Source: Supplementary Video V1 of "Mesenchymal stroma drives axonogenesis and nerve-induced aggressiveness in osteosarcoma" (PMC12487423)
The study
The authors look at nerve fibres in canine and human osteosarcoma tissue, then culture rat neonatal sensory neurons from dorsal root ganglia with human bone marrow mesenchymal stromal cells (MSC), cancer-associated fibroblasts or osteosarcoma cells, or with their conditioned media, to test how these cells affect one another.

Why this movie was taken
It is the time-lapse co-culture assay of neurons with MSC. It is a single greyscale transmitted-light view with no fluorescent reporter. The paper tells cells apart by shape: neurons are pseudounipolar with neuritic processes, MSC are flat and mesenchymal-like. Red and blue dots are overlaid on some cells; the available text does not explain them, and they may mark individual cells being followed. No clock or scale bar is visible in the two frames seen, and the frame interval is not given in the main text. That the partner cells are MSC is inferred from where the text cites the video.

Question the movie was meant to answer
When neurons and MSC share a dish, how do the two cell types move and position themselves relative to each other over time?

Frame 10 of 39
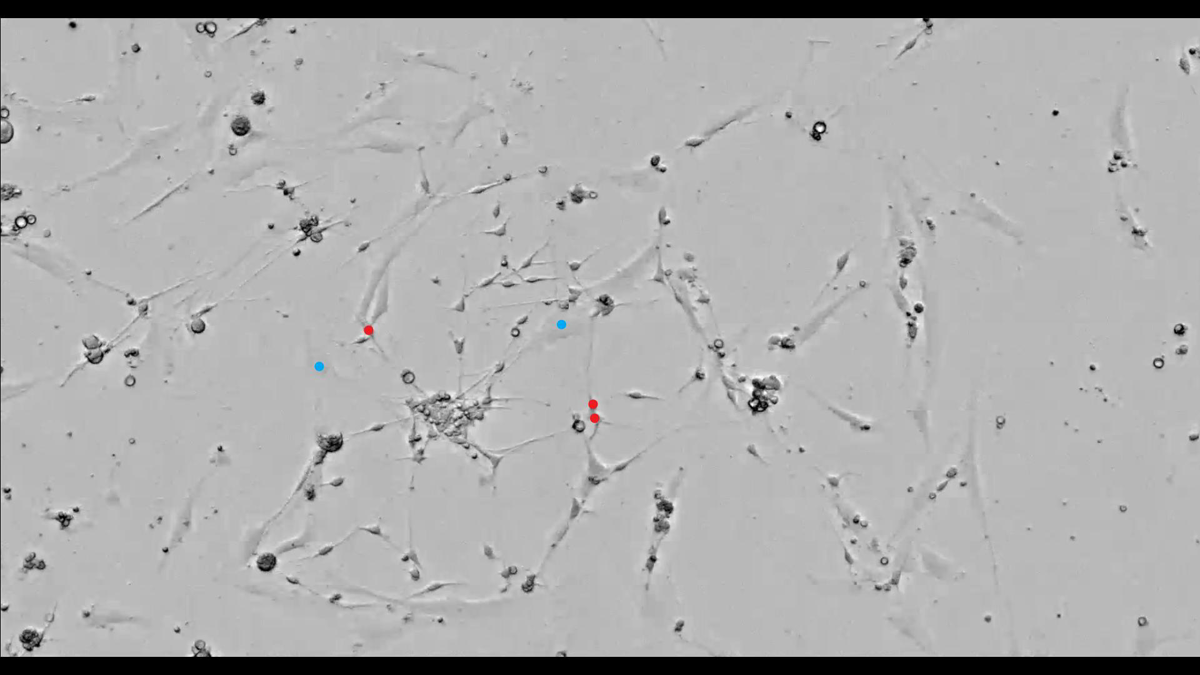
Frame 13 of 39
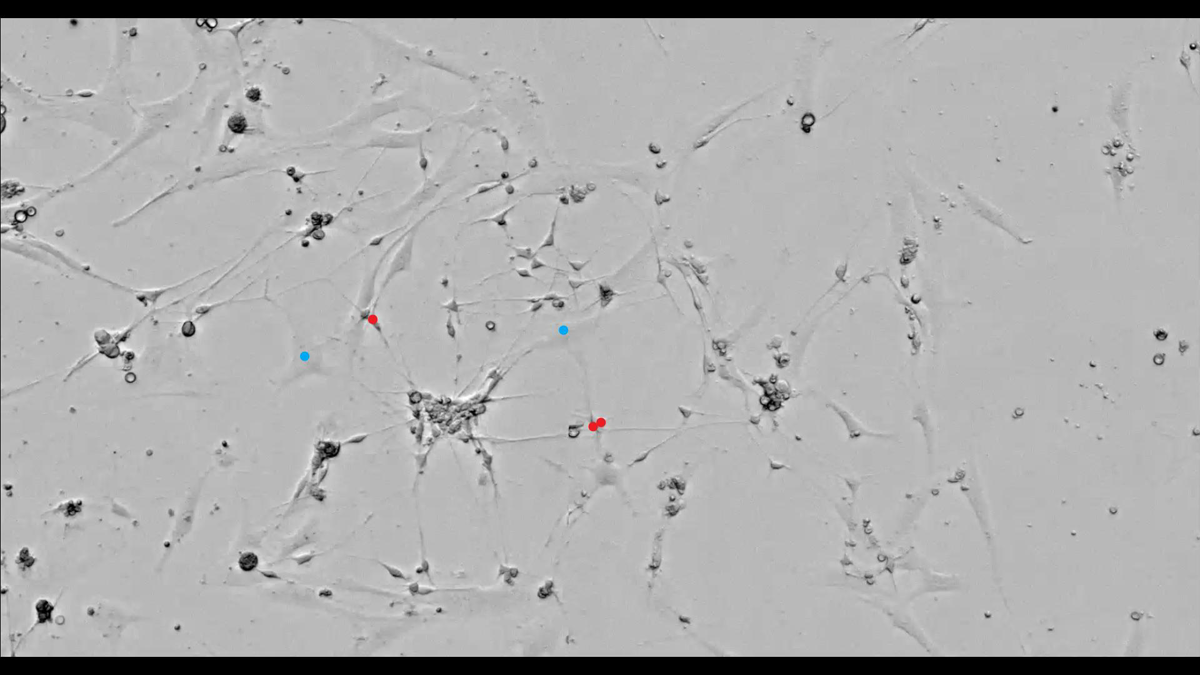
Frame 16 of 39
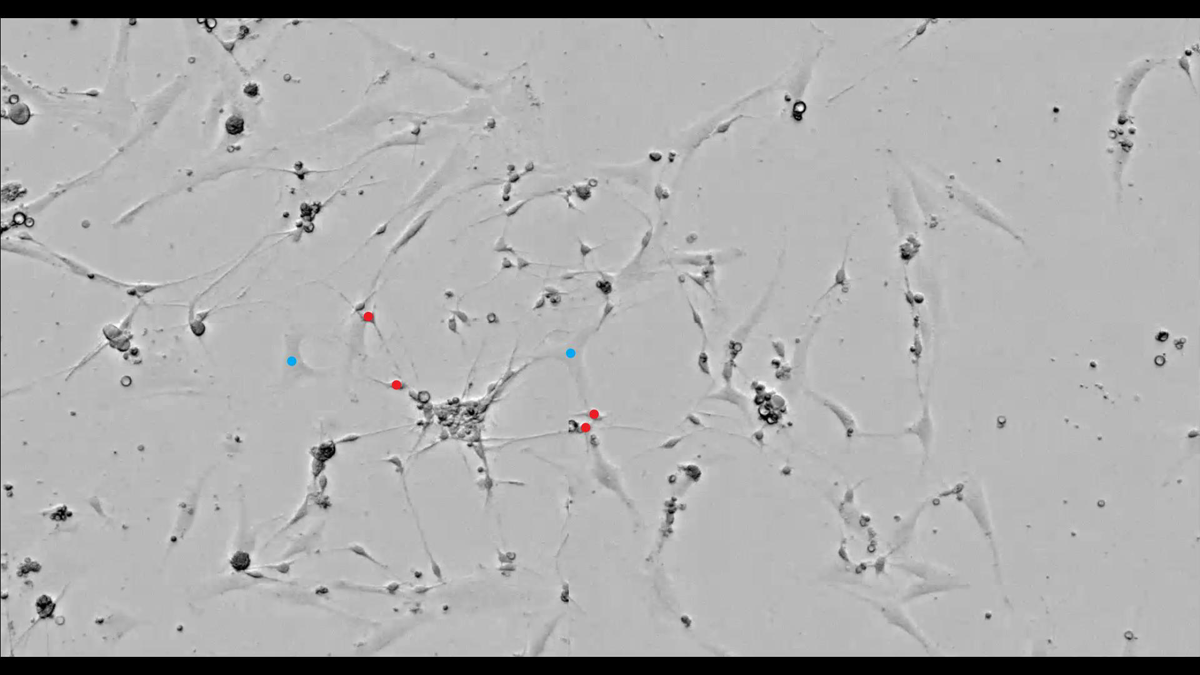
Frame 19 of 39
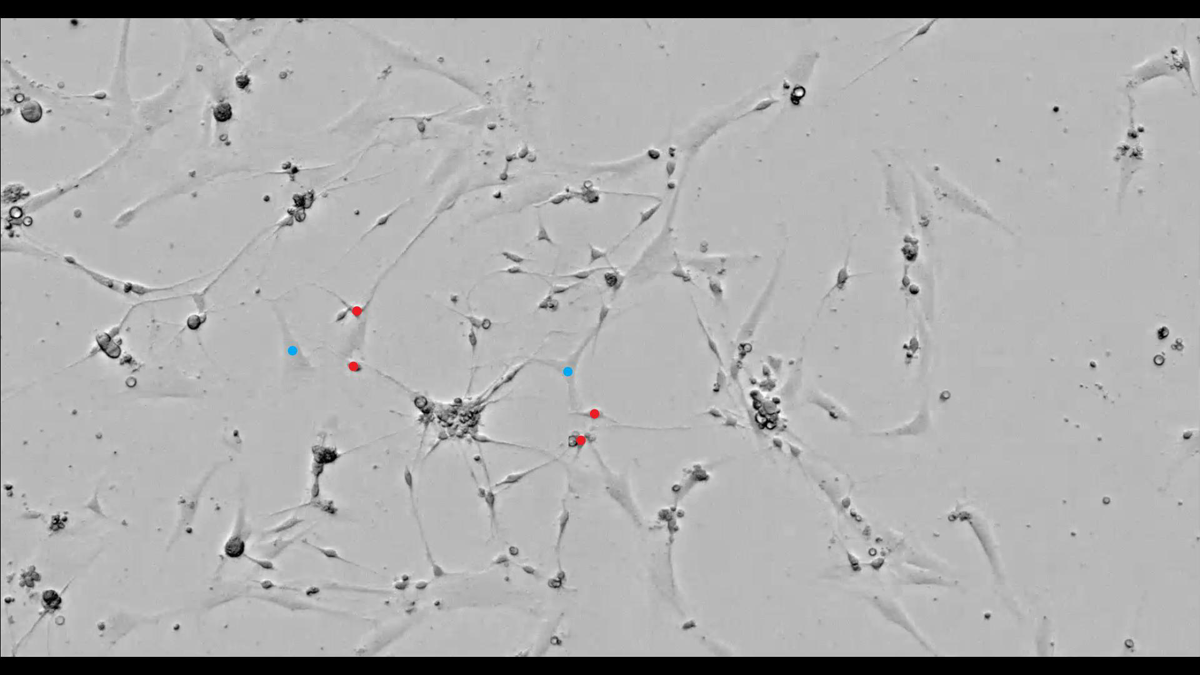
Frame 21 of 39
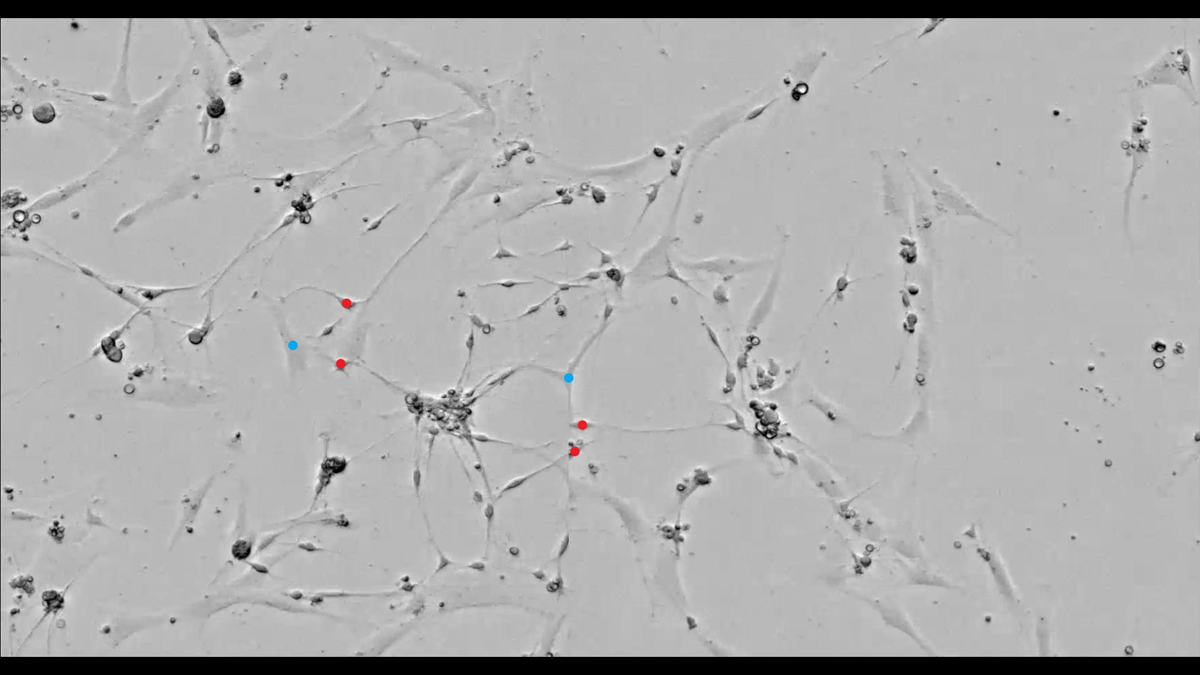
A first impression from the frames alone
Two neurite-like strands zip into one cord, then unzip, and one strand breaks. Seen: strands leaving one cell group, separate at frames 10-15, merge into a single straight cord with a fork by frames 17-19. The flat side process at the fork withdraws at frames 20-21 while the cord stays joined. The fork slides back toward its origin at frame 22, one strand is discontinuous at frame 23 and gone at frame 24. Known: in other axon cultures, zippering reflects adhesion balanced against tension. Inference: one site shows the balance tipping both ways, with the flat cell possibly moving the fork but not needed to hold it.

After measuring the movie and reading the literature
Thin cell strands join, then one lets go
At one place in a dish of rat sensory neurons and human stromal cells, thin strands came to lie along one cord for roughly an hour, and then one strand let go and pulled back to its cell between two frames; what the strands are and why they let go is untested.

Two tests of the tension idea gave no support. The left cell's position does not follow the fork (r about -0.28 over 10 frames, my arithmetic), and the trunk does not spring back in the first frame after a strand lets go. Labels, fast imaging and force changes, which the claim needs, cannot be had from this file.

What is seen is one event at one site in one movie. Rat sensory neurons share a dish with human stromal cells. At the left, several strands run separately towards an upper-right cell group in frames 10-15 and lie on a single trunk by frames 17-20. The fork of the left strand is at 59-66 px in frames 13-16 and 92-97 px in frames 17-21. A separate test finds the second line in the intervening stretch in 4 of 4 frames from 13 to 16 and in 0 of 6 from 17 to 22. In frame 22 the strand reaches the trunk; in frame 23 it is a blunt stump; in frame 24 it is gone. That is about nine minutes per step if the file covers the stated six hours.

Other parts are weaker. The reversal before loss is one frame and about 10 px, within the error of synthetic forks. A second fork opens by about 7 px between frames 20 and 21, stable to settings but also small. A looser tracker disagreed in about half the frames, and frames 11-12 do not fit a steady rise. There are at least four strands, the flat process belongs to another junction, and a further strand detached at frame 20. Detachment fits as well as breakage.

Identity is open. A flat grey cell lies along the later trunk line in frames 1-3, so the trunk may begin as a stromal process; the paper's fixed images show neurites along such processes. Later it is thin and beaded. The spindle cells could be glia: control cultures in Fig. 5A contain many nuclei among the axons.

The paper uses the movie for mutual attraction only, and the co-culture figures opened show no strand dynamics. The nearest opened work, PMC5478281, measured zipping and unzipping of olfactory axons, and PMC4699001 notes earlier inference in sensory neurites. What remains new is one unlabelled example in a different dish.

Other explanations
1. The trunk is a process of a flat MSC-like cell carrying thin neurites, and the early strands are partly its edges (about 30%). FOR: a broad grey flat cell lies along the later trunk line in frames 1-3; the trunk is wider in 15-16 than in 17-19. Fig. 4A and 4C show neurites lying along MSC processes. AGAINST: from frame 22 the trunk is thin and beaded and remains as a strand from a spindle cell to the end.
2. Retraction or fading of strand A's distal part, without zippering (about 20%). FOR: the second line declines gradually, 3.7, 2.1, 1.4, 1.3, before vanishing. AGAINST: A still meets the trunk in 17-22 by eye.
3. Crossing at different heights (about 5%). AGAINST: the strand ends at the trunk and no continuation is seen. Focal depth not testable.
4. Compression or focus artefact (about 5%). FOR: frames 2-9 are affected. AGAINST: mean brightness 182.4-182.9 throughout and a high-contrast stump in frame 23.
Separate question, cutting across all: glial rather than neuronal processes. FOR: spindle cells migrate and are bipolar; in Fig. 5A many nuclei lie among the axons without an obvious stained cell body, even in control medium (by eye). AGAINST: the authors name them neurons, by shape only. Not testable here.

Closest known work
PMC5478281 (opened in passages), nearest: mouse olfactory axons zip and unzip along their shafts at about 0.3-2 um/min; adhesion against tension; pulling opens zippers; one dragged zipper opened then was released. Same: thin strands with moving forks. Differs: labelled system by purity, measured forces, fast imaging. Left as new: only one unlabelled example in a DRG plus MSC dish.
PMC4699001 (opened): abstract of the same work, 0.2-1 um/min; says similar processes were inferred in 1982 for Xenopus sensory neurites, so sensory neurites are not new either.
PMC8843091 (not opened, abstract): C. elegans neurite zippering by differential adhesion.
PMC5902548 (not opened, abstract): genetics of DRG axon fasciculation.
No matching DRG plus MSC time-lapse appeared in the searches, which covered titles and abstracts only.

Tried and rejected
Upper-right fork tracking in frames 12-13 (wrong strand) and 21-22 (failed); redone with seeds in a check, still undefined in 14, 22 and 23 in practice (wide ranges). Loose A tracker in a check overran. Extrapolated crossings unstable. Some trunk width fits failed (trunk at 75-105 in frames 13, 15 and 16 returned negative amplitude from a sloping background, so the narrowing is indicative only; frame 19 at 40-60 ignored). Recoil and cell-position tests run, no support for tension. The left-cell segmentation changes size (67-195 px), so its position in frames 12, 14 and 15 is doubtful. No conversion to micrometres.

